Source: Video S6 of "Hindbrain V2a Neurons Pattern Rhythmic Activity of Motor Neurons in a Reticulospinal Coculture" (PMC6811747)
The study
The authors sort two excitatory mouse neuron types by flow cytometry, HB9:GFP+ spinal motor neurons made from embryonic stem cells and Chx10:CFP+ hindbrain V2a neurons from E12.5 embryos. They grow them alone or together on a layer of mouse cortical astrocytes and record their spontaneous activity with electrode arrays, patch clamp and calcium imaging.

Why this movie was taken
It shows calcium in a coculture of both types at single-cell resolution. Cells are loaded with the calcium dye Rhodamine3 (Rhod-3; shown in grey, brighter when calcium rises). Green boxes outline two HB9+ neurons, identified by GFP in a separate image; Chx10+ neurons are not marked. No drug or stimulus is mentioned for this movie. Single panel, widefield fluorescence, room temperature. Each pixel's minimum over the recording was subtracted and contrast adjusted, so grey levels are relative. Playback covers 1–80 s of the recording at 20 frames per second; many frames are duplicates (about 400 distinct of 800). No printed clock or scale bar; culture age is not given.

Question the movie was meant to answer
How does calcium in the two outlined HB9+ neurons behave over time in coculture, and how does it relate between them and to the rest of the field?

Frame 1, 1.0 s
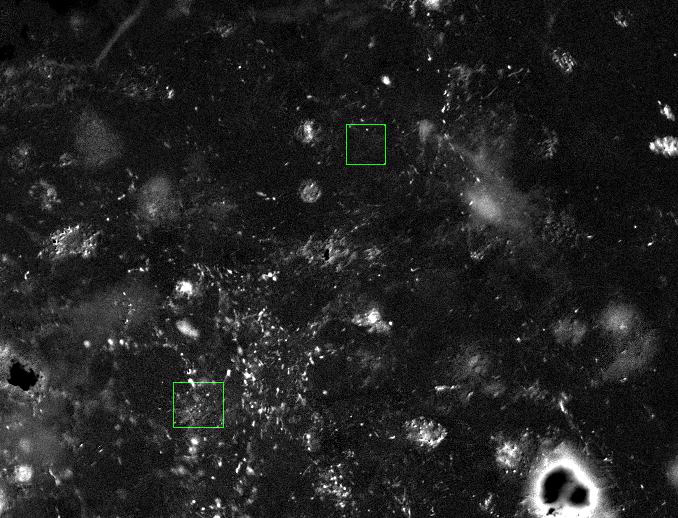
This coculture places two excitatory neuron types, HB9+ spinal motor neurons and Chx10+ hindbrain V2a neurons, on cortical astrocytes that support their survival and synapse formation. In neurons generally, firing opens voltage-gated calcium channels, so somatic calcium jumps within a fraction of a second and then decays over about a second or more as pumps and exchangers clear it. Glutamate released by V2a neurons, and glutamate or acetylcholine from motor neurons, can recruit neighbours into shared bursts. Astrocyte calcium usually rises more slowly, through release from internal stores. Without a stimulus, the recording asks whether the two outlined motor neurons fire spontaneously, and whether together.

Both HB9+ neurons now appear to be at or near resting calcium: the upper box is almost black and the lower holds only faint grains, with no filled soma. Because each pixel's minimum was subtracted, this means close to their own lowest level, not calcium-free. Elsewhere, scattered rounded bodies and broad hazy patches sit above their minima; the hazy ones may be astrocytes, but neither identity nor activity can be read from one frame. The bright puncta are probably dye held in mitochondria or other organelles, whose movement would survive the subtraction.

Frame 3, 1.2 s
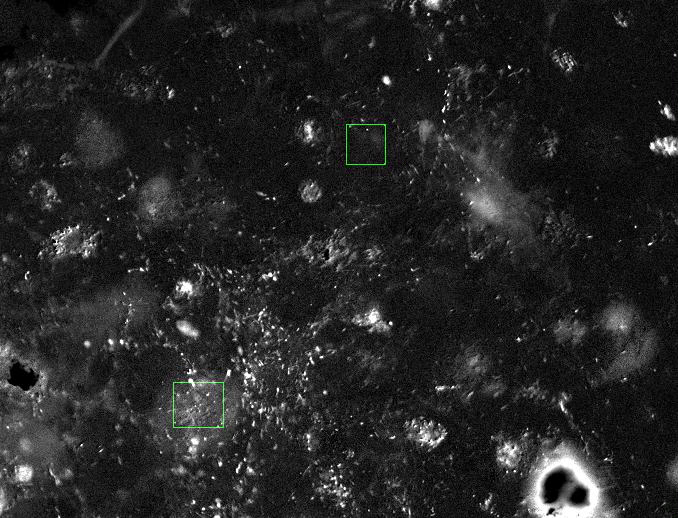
The lower HB9+ neuron is now raising its calcium, most likely because it has just fired one or more action potentials. Within 0.2 s a smooth glow fills its box and spills past the edges, while the bright grains within it stay put. That pattern fits dye reporting calcium throughout the cytosol rather than organelles moving. The spread beyond the box is probably out-of-focus light from a rounded soma sitting above the astrocyte layer, blurred by widefield imaging.

So fast a rise suits calcium entry through voltage-gated channels better than the slower store release typical of astrocytes, though one interval cannot show how many spikes occurred or whether synaptic input drove them.

The upper HB9+ neuron shows at most a faint greying, too weak to call a shared event yet. Most other cell bodies and hazy patches hold their levels, so no field-wide burst is evident at this moment.

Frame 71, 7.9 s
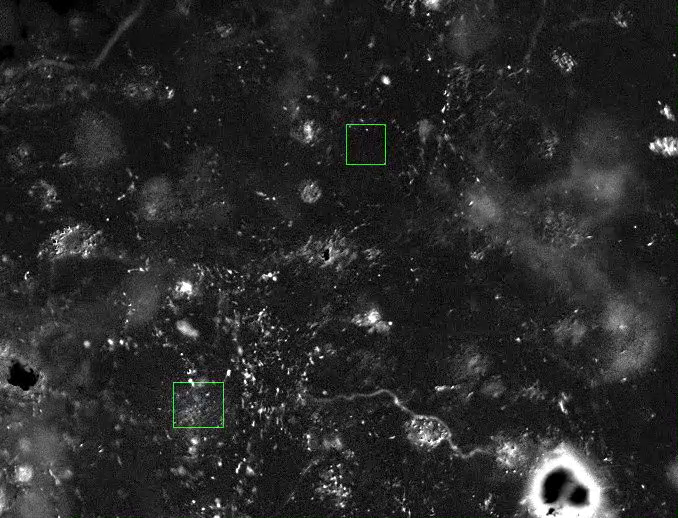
Calcium is now spreading slowly through what are probably astrocytes. The broad, hazy cell beside the upper HB9+ neuron fades over several seconds, while a neighbour further from that neuron brightens, first along the side facing it and then across its body. A second faint band later reaches toward another hazy cell. Such stepwise spread suits an astrocyte calcium wave, in which IP3 passing through gap junctions, or released ATP, triggers store release in the next cell.

A thin process past two rounded bodies also lights up progressively from about 3.5 s, starting near the intensely bright body and advancing away from it for seconds. An action potential would cross it in milliseconds, so this is more likely a regenerative store-release wave, although the cell type is unknown.

The lower HB9+ neuron has largely recovered by about 4 s, then fires once more: its calcium steps up over about 0.2 s at 6.9–7.1 s and decays within 1–2 s, as expected for one or a few spikes. The mesh barely changes, so this looks like the cell's own firing. The upper HB9+ neuron stays near its minimum. Neither visibly follows the glial-like activity.

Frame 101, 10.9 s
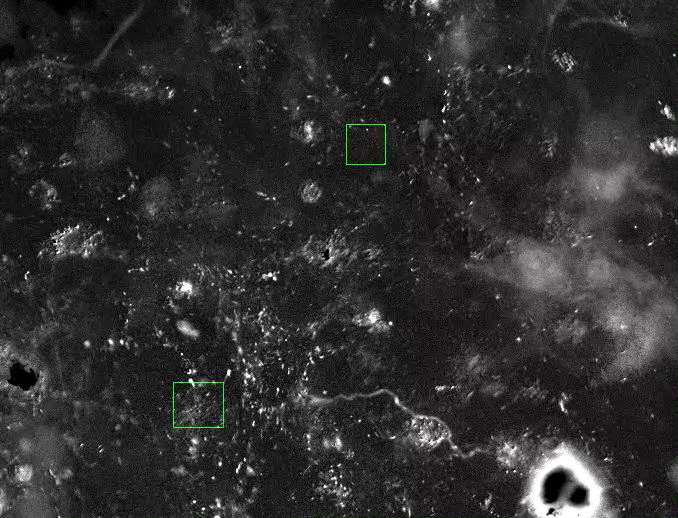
The probable astrocyte wave has now recruited further cells. The faint band seen earlier turns out to be the start of their response: over about 3 s it fills in as at least two adjoining broad bodies with brighter rounded centres, probably the thicker soma around the nucleus. From about 10 s, a tapering process on the side toward the middle of the field also fills, after its cell body.

Meanwhile, the hazy cell nearest the upper HB9+ neuron continues to fade, while the neighbours further out stay raised or climb. This staggered rise and recovery favours cell-to-cell signalling with store release and reuptake over a single synchronous burst, though gap-junction IP3 and released ATP cannot be separated here.

The thin process beside the rounded bodies remains lit along its length, so its calcium clears slowly too.

The neurons are only beginning to stir. From about 10.1 s the neurite mesh greys slightly, and at 10.5 s the upper HB9+ neuron's box takes a small upward step that holds to 10.9 s; this may be weak firing or synaptic activity. The lower HB9+ neuron shows no new transient.

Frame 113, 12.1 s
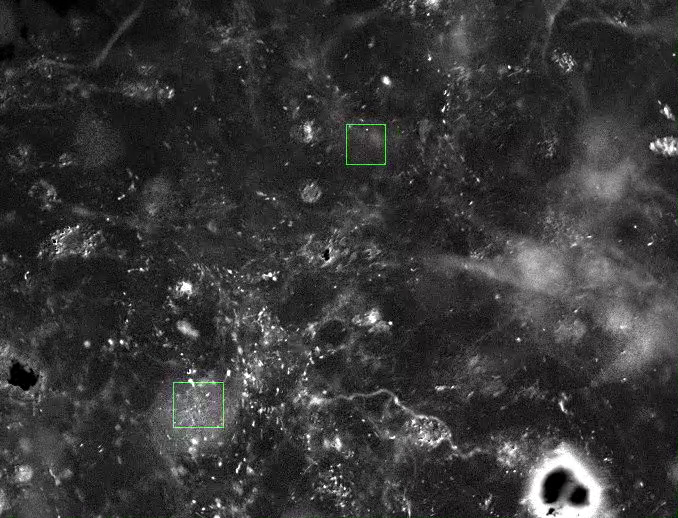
A network burst is starting, and the upper HB9+ neuron is among the first to show it. Its box steps up at 11.1 s, one interval before the lower neuron's first jump, and keeps climbing to 12.1 s. The lower HB9+ neuron jumps at about 11.3 s, sags slightly but stays raised, then steps higher from 11.9 to 12.1 s, with a smooth glow spilling past its box. The second rise starts before the first has cleared, so calcium sums; the larger step probably reflects more spikes.

Fine processes fill with them in the grain-rich region beside the lower neuron, outlining dark rounded gaps, and in a fibre near the top of the field. This rise accelerates until 12.1 s in widely separated places, which suggests synaptically driven recruitment, with neurites filling with calcium. The upper neuron's lead of about 0.2 s does not make it the driver, because unmarked cells may have fired earlier still.

The probable astrocytes continue on their own slower schedule: the tapering process keeps filling toward the middle of the field, beginning before this step.

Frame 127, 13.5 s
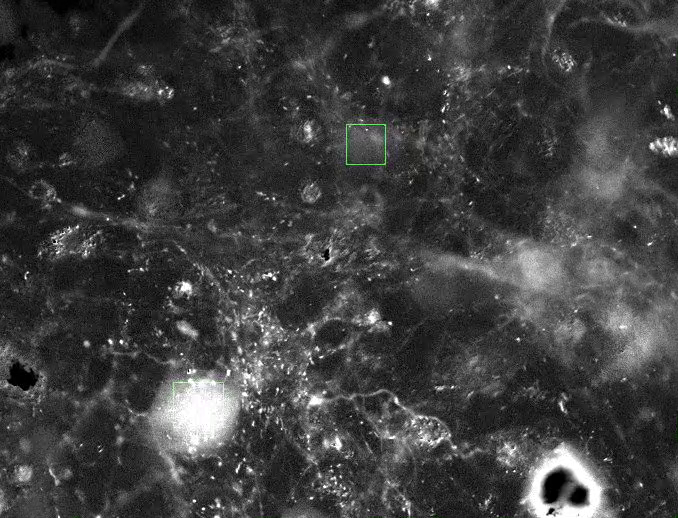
The burst is now sustained, and the lower HB9+ neuron is probably firing a prolonged train. Its calcium climbs through successive frames for about 1.4 s instead of jumping and decaying, until the core of the soma saturates the display, so its true peak cannot be read. Entry with each spike is evidently outpacing clearance, perhaps helped by persistent depolarization or NMDA receptor calcium entry.

Processes leaving this soma sideways and downward light up by about 12.6–12.8 s, consistent with dendrites filling as spikes and synaptic input open their channels. A long fibre on the far side of the field and the fine neurite mesh beside the soma brighten over the same period and stay raised. This strengthens the case for a shared network burst, probably recurrent excitation.

The upper HB9+ neuron climbs over the same 1.4 s to a soft glow filling its whole box, brightest toward one corner. It rises more than the tissue around it, so it probably takes part, but with a much smaller signal; neurite or out-of-focus light may contribute. The probable astrocytes change little, so the burst has not visibly altered their slower wave.

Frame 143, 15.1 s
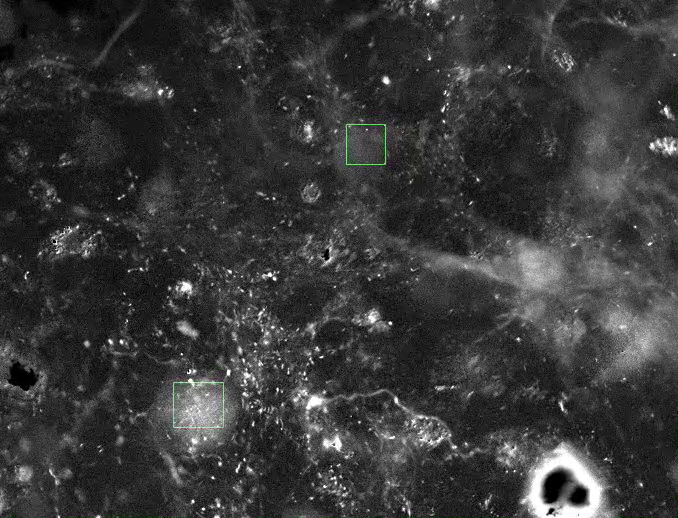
The network burst is ending, and the lower HB9+ neuron is clearing its calcium load. Its soma eases down from 13.5 s, pauses around 14.3 s, then falls fastest between 14.5 and 15.1 s, to a moderate glow. The pause could be a last few spikes; the steeper fall suggests firing has stopped or greatly slowed, letting pumps and exchangers outpace entry. Calcium is still above its pre-burst level, so recovery is incomplete.

The neurite mesh and the long fibre fade over the same interval, as expected if shared excitation is collapsing. Synaptic depression or calcium-activated potassium currents could end such a burst, but neither is tested here. The upper HB9+ neuron holds its soft glow until about 14.3 s and then weakens too, supporting participation, though stray light remains possible.

The probable astrocytes do not follow this decay: the tapering process fills further toward the middle of the field, and fine branches around its cell body become clearer. Their separate timing again fits slow store release.

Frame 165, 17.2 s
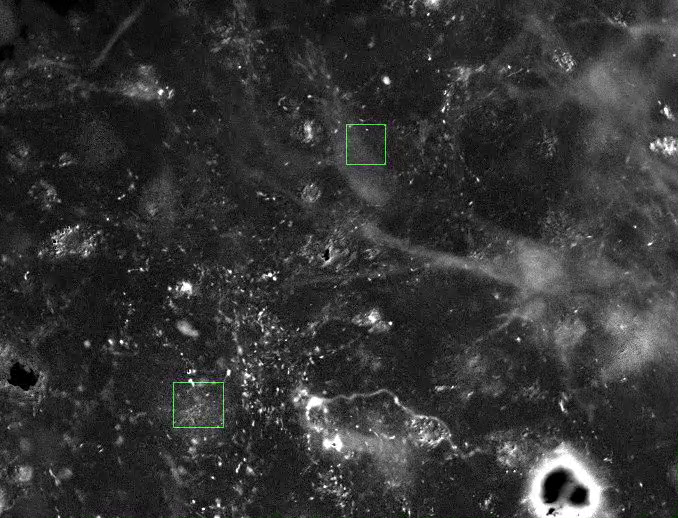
The lower HB9+ neuron is completing its recovery from the burst. Its soma dims steadily from 15.1 s to a faint glow at 17.2 s with no new step, and the process below it and the nearby neurite mesh fade too. This smooth decay suggests that firing has stopped, or nearly so, while pumps and exchangers clear the accumulated calcium; slow unbinding from buffers and dye may prolong the tail.

The probable astrocytes are meanwhile recruiting new territory. The tapering process fills further toward its tip, and from about 16.1 s an elongated hazy body brightens just beyond it, beside the upper HB9+ neuron. That order suits cell-to-cell spread of the store-release wave. Another broad patch brightens gradually below the lit thin process, though its source is unclear.

The upper HB9+ neuron shows no separate transient. The faint glow now crossing its box seems continuous with the hazy body, so it may be glial signal, which also makes any lingering neuronal response hard to judge.

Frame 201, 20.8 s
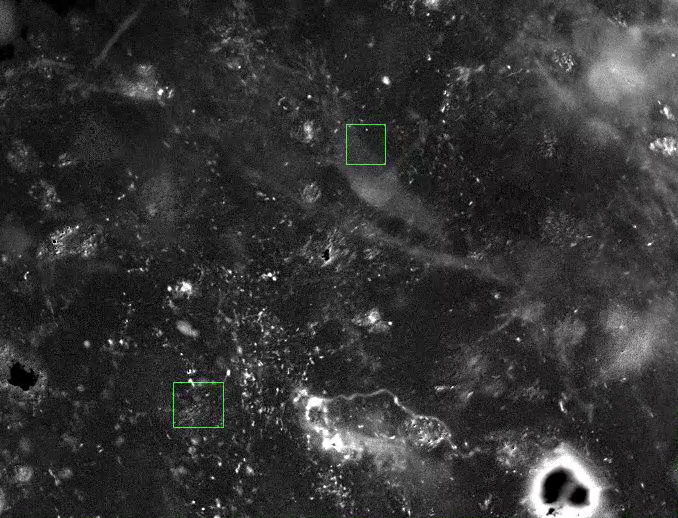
The probable astrocyte wave is moving on, with the earlier-recruited cell recovering while others rise. The cell body at the base of the tapering process keeps fading throughout and is nearly lost in the background by 20.8 s, whereas its process dims later and is still visible. Since the soma also filled first, recovery roughly follows the order of activation, as expected if each region releases its stores and then pumps calcium back through SERCA and out of the cell.

The elongated body beside the upper HB9+ neuron brightens until about 19.5 s and then holds, its signal extending away from that neuron. A broad cell at the far edge of the field also climbs steadily, and a faint band beside it appears by about 20.2 s, perhaps a process being recruited. The patch below the lit thin process strengthens near the intensely bright bodies.

The lower HB9+ neuron is back near its minimum, and the upper one shows no transient. The glow mostly lies outside the upper box, supporting a glial source.

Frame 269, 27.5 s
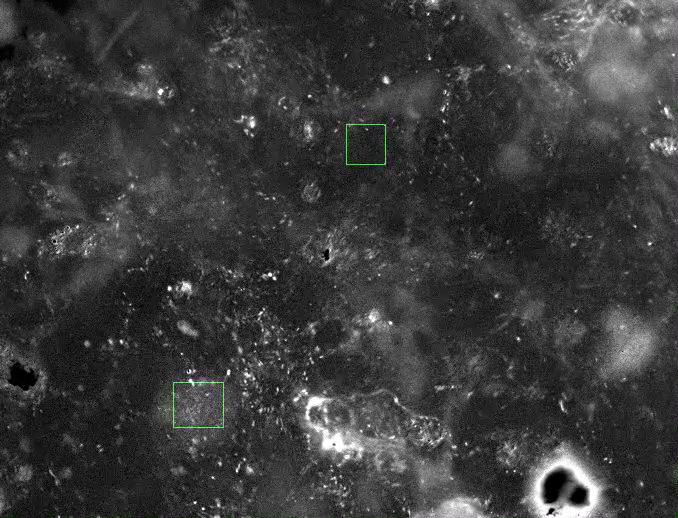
The lower HB9+ neuron is firing again, but more modestly than in the earlier burst. Its calcium steps up at 22.4 s, again at 23.6–23.8 s to a peak near 24.0 s, and again at 26.1 and 27.5 s, each step taking one or two frames and then decaying over a second or two. These similar-sized steps fit single spikes or small groups, each adding calcium before the last is cleared.

The bout at 24 s is a smaller network event. The neurite mesh brightens around its dark rounded gaps from 23.8 s, and the upper HB9+ neuron rises as well, most at one corner but across its whole box, to a peak at about 24.8 s before falling back by 26 s. Its response is smaller than in the earlier burst and peaks some 0.8 s after its partner's. The isolated steps at 26.1 and 27.5 s have no such echo, so they are probably the lower neuron's own firing.

The probable astrocyte activity is relocating. The elongated body beside the upper neuron and the tapering process fade together over about 4 s, while a broad band on the opposite side of the field rises from about 20–21 s to a peak near 25 s. Later, haze appears just above the upper neuron and near the lit thin process, which is itself fading. These scattered onsets suggest several local store-release events, not one advancing front.

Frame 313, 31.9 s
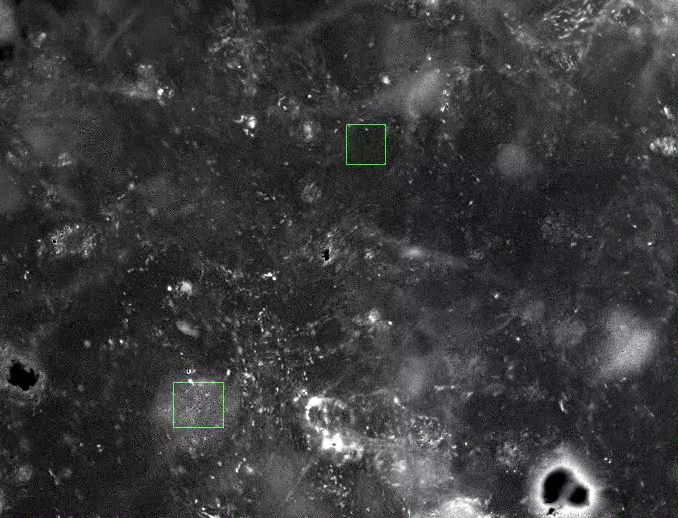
The lower HB9+ neuron keeps firing sparsely, with a pause in between. Its calcium steps up at about 28.4 s, drains until 31.3 s, then steps at 31.5 and again at 31.9 s, with the glow spilling past its box. The last two steps are nearly equal and neither has cleared before the next, which fits separate spikes or small groups adding together.

This looks like the cell's own activity and not a network event. At 31.9 s fine strands become clearer beside the soma, running from it toward mid-field, as expected if spikes invade its own neurites, but the mesh as a whole, the distant fibres and the upper HB9+ neuron hardly change.

The probable astrocytes keep trading activity. The haze just above the upper neuron builds over several seconds into a defined, tapering cell body, while the large hazy cell at the far edge fades and the broad band on the opposite side also recedes. From about 28 s, a spindle-shaped cell or process lights up in mid-field, well apart from these. Such gradual, separated onsets support independent store-release events, and they precede the neuron's jump, so it did not trigger them.

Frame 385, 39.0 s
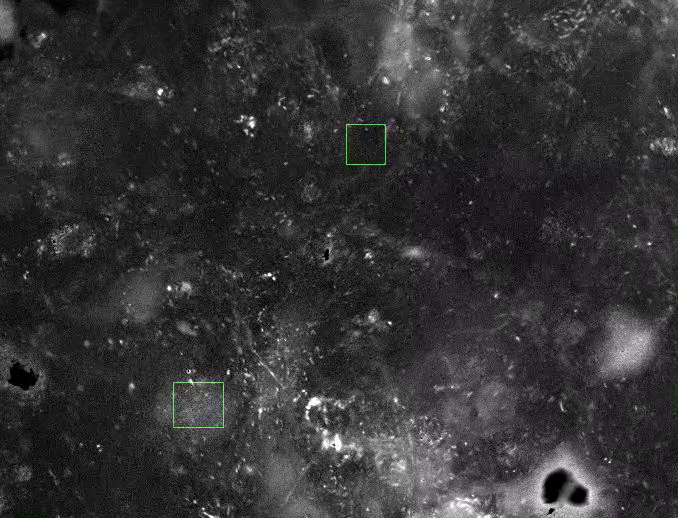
The lower HB9+ neuron is firing in an irregular, low-rate pattern, and the jump at 31.9 s did not grow into a sustained burst. After dimming by 33 s, its calcium steps up at about 33.9, 34.7, 35.5, 35.8, 37.6, 38.0 and 38.6 s. Most steps are similar in size and decay over a second or two, so each is probably one spike or a small group. Summation of closely spaced steps explains why its glow looks uneven.

The upper HB9+ neuron shows no step and stays near its minimum, and the distant fibres do not respond. Between bursts, then, this neuron fires without visibly recruiting its partner; the firing may be intrinsic or driven by weak local input.

The probable astrocytes show clearer local spread. Above the upper neuron, a neighbour further away is already rising by 33 s while the tapering cell is near its peak, and the tapering cell then fades from about 36 s. Near the intensely bright bodies, a hazy patch shifts outward over about 7 s, its starting region dimming as rounded bodies appear ahead. Such handover fits store release passing between cells.

New haze also builds beside the lower neuron from about 35 s and in a rounded body above it by 37.8 s. Their slow rise looks glial, but the fine strands within the first leave a neurite contribution possible.

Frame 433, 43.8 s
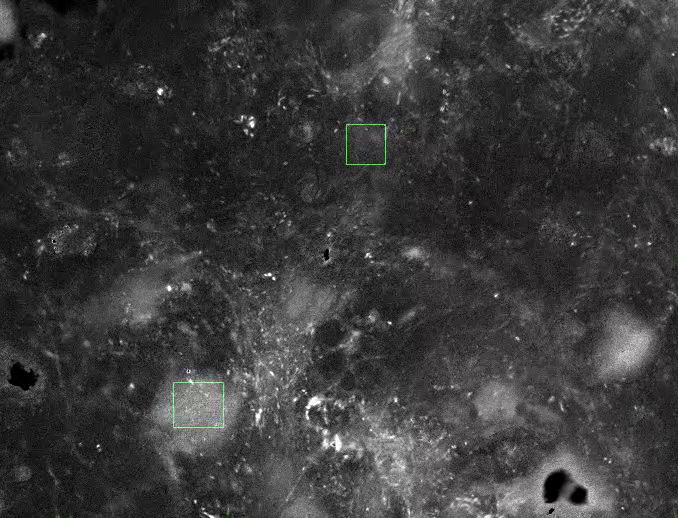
The lower HB9+ neuron passes from sparse firing into another network burst, and the upper one joins in the same frame. The lower soma takes single small steps at 39.6, 40.4 and 41.4 s and drains by 42.8 s. From 43.0 s it steps up repeatedly, most strongly at 43.8 s, with the process below it lit. The upper neuron was flat until 42.8 s, then climbs step by step from 43.0 s, as fast in proportion as its partner though far dimmer.

Over the same 0.8 s the neurite mesh brightens around its dark rounded gaps, fine strands appear across the field, and fibres on both sides of it rise. This repeats the pattern at about 11–12 s, so the unequal pairing is probably real: both may receive shared excitatory input. Out-of-focus neurites could still add to the upper signal.

The haze beside the lower neuron now looks mainly glial. It spreads away from the intensely bright bodies and fills a broad body toward mid-field between about 39.8 and 42.2 s, before the burst and too slowly for spikes. Above the upper neuron, a probable astrocyte also extends its signal sideways along a curved band by 43.0 s, again ahead of the burst.

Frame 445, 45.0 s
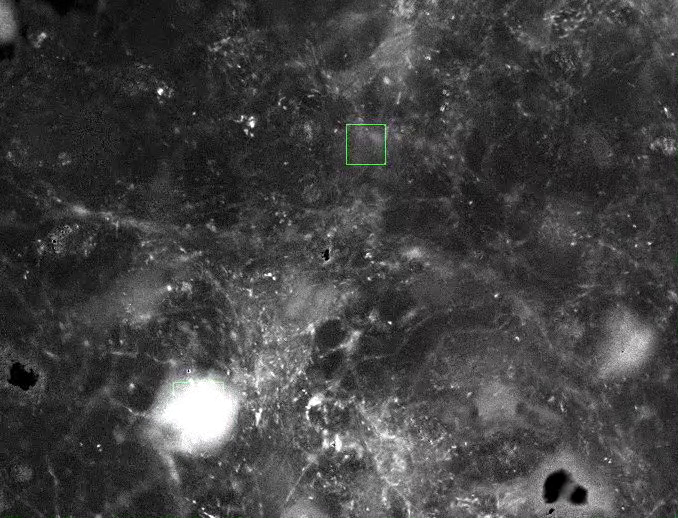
The lower HB9+ neuron has escalated into a full burst, probably a sustained train like its earlier large one. Its calcium rises more slowly between 43.8 and 44.0 s, climbs steeply to 44.4 s, then keeps rising until most of the soma saturates from about 44.8 s, hiding any peak. The uneven climb suggests spike groups of different size, with entry outpacing clearance throughout.

Its processes brighten with the soma, as expected if firing and synaptic input load the dendrites. Over the same few hundred milliseconds a long fibre well away from the soma, thin winding neurites across mid-field and the mesh around the dark gaps also fill, which supports recurrent excitation shared by many cells.

The upper HB9+ neuron climbs in parallel, adding to the rise it began at 43.0 s, and levels off at about 45 s. Its whole box fills, with one corner brightest. That corner is continuous with a beaded fibre leading away from it, so a passing neurite probably adds to a weaker somatic signal. The probable astrocytes barely change, so this burst has not visibly recruited them yet.

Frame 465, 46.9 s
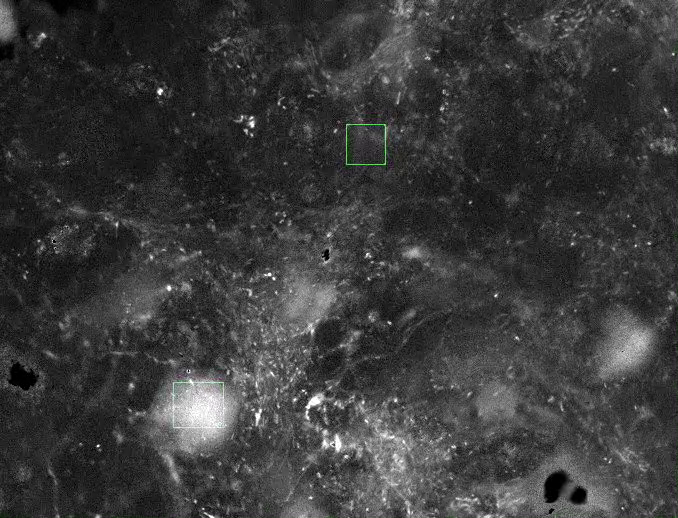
The network burst is collapsing, and the lower HB9+ neuron is now clearing calcium faster than it enters. Its core stays saturated until about 45.9 s, but the saturated area begins to shrink after 45.4 s, and the soma then drops steeply to a moderate glow by 46.9 s. A renewed spike group during the decline cannot be read reliably, because a step in the whole picture at about 45.5 s mimics a dip. Both large bursts took nearly 4 s from the lower neuron's first step to this partial recovery, which suggests a repeated network cycle, though two examples cannot establish a fixed duration.

The neurite mesh, the long fibre and the winding mid-field neurites fade over the same interval, as expected when recurrent excitation fails. The upper HB9+ neuron falls with them, so it follows the burst in both directions; a neurite crossing its brightest corner would do the same.

The rounded hazy body above the mesh and the broad cell at the far side hold their levels, so these probable astrocytes still keep their own timing.

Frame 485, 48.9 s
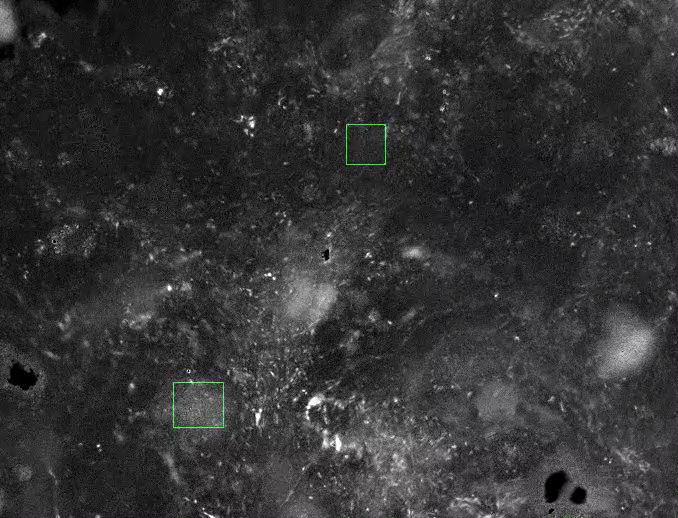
The lower HB9+ neuron is completing its recovery from the second large burst, with no sign of renewed firing. Its somatic calcium falls steeply until about 47.6 s, then more gradually to a faint glow at 48.9 s, without a new step. Pumps and exchangers probably remove calcium fastest while the load is high, and buffers and dye then release the remainder slowly. The earlier large burst took a similar 2 s to go from moderate to faint glow, so clearance appears reproducible in this cell.

The neurite mesh, the winding mid-field neurites and the long fibre sink toward background over the same period, which suggests that the shared network excitation has ended. The upper HB9+ neuron's box fades until about 48.3 s and stays low, but it remains above its level just before the burst, so its recovery is incomplete or low-rate firing continues.

The rounded hazy body above the mesh and the broad cell at the far side stay raised, so these probable astrocytes outlast the burst. The curved glial band above the upper neuron fades gradually, probably finishing its own earlier response.

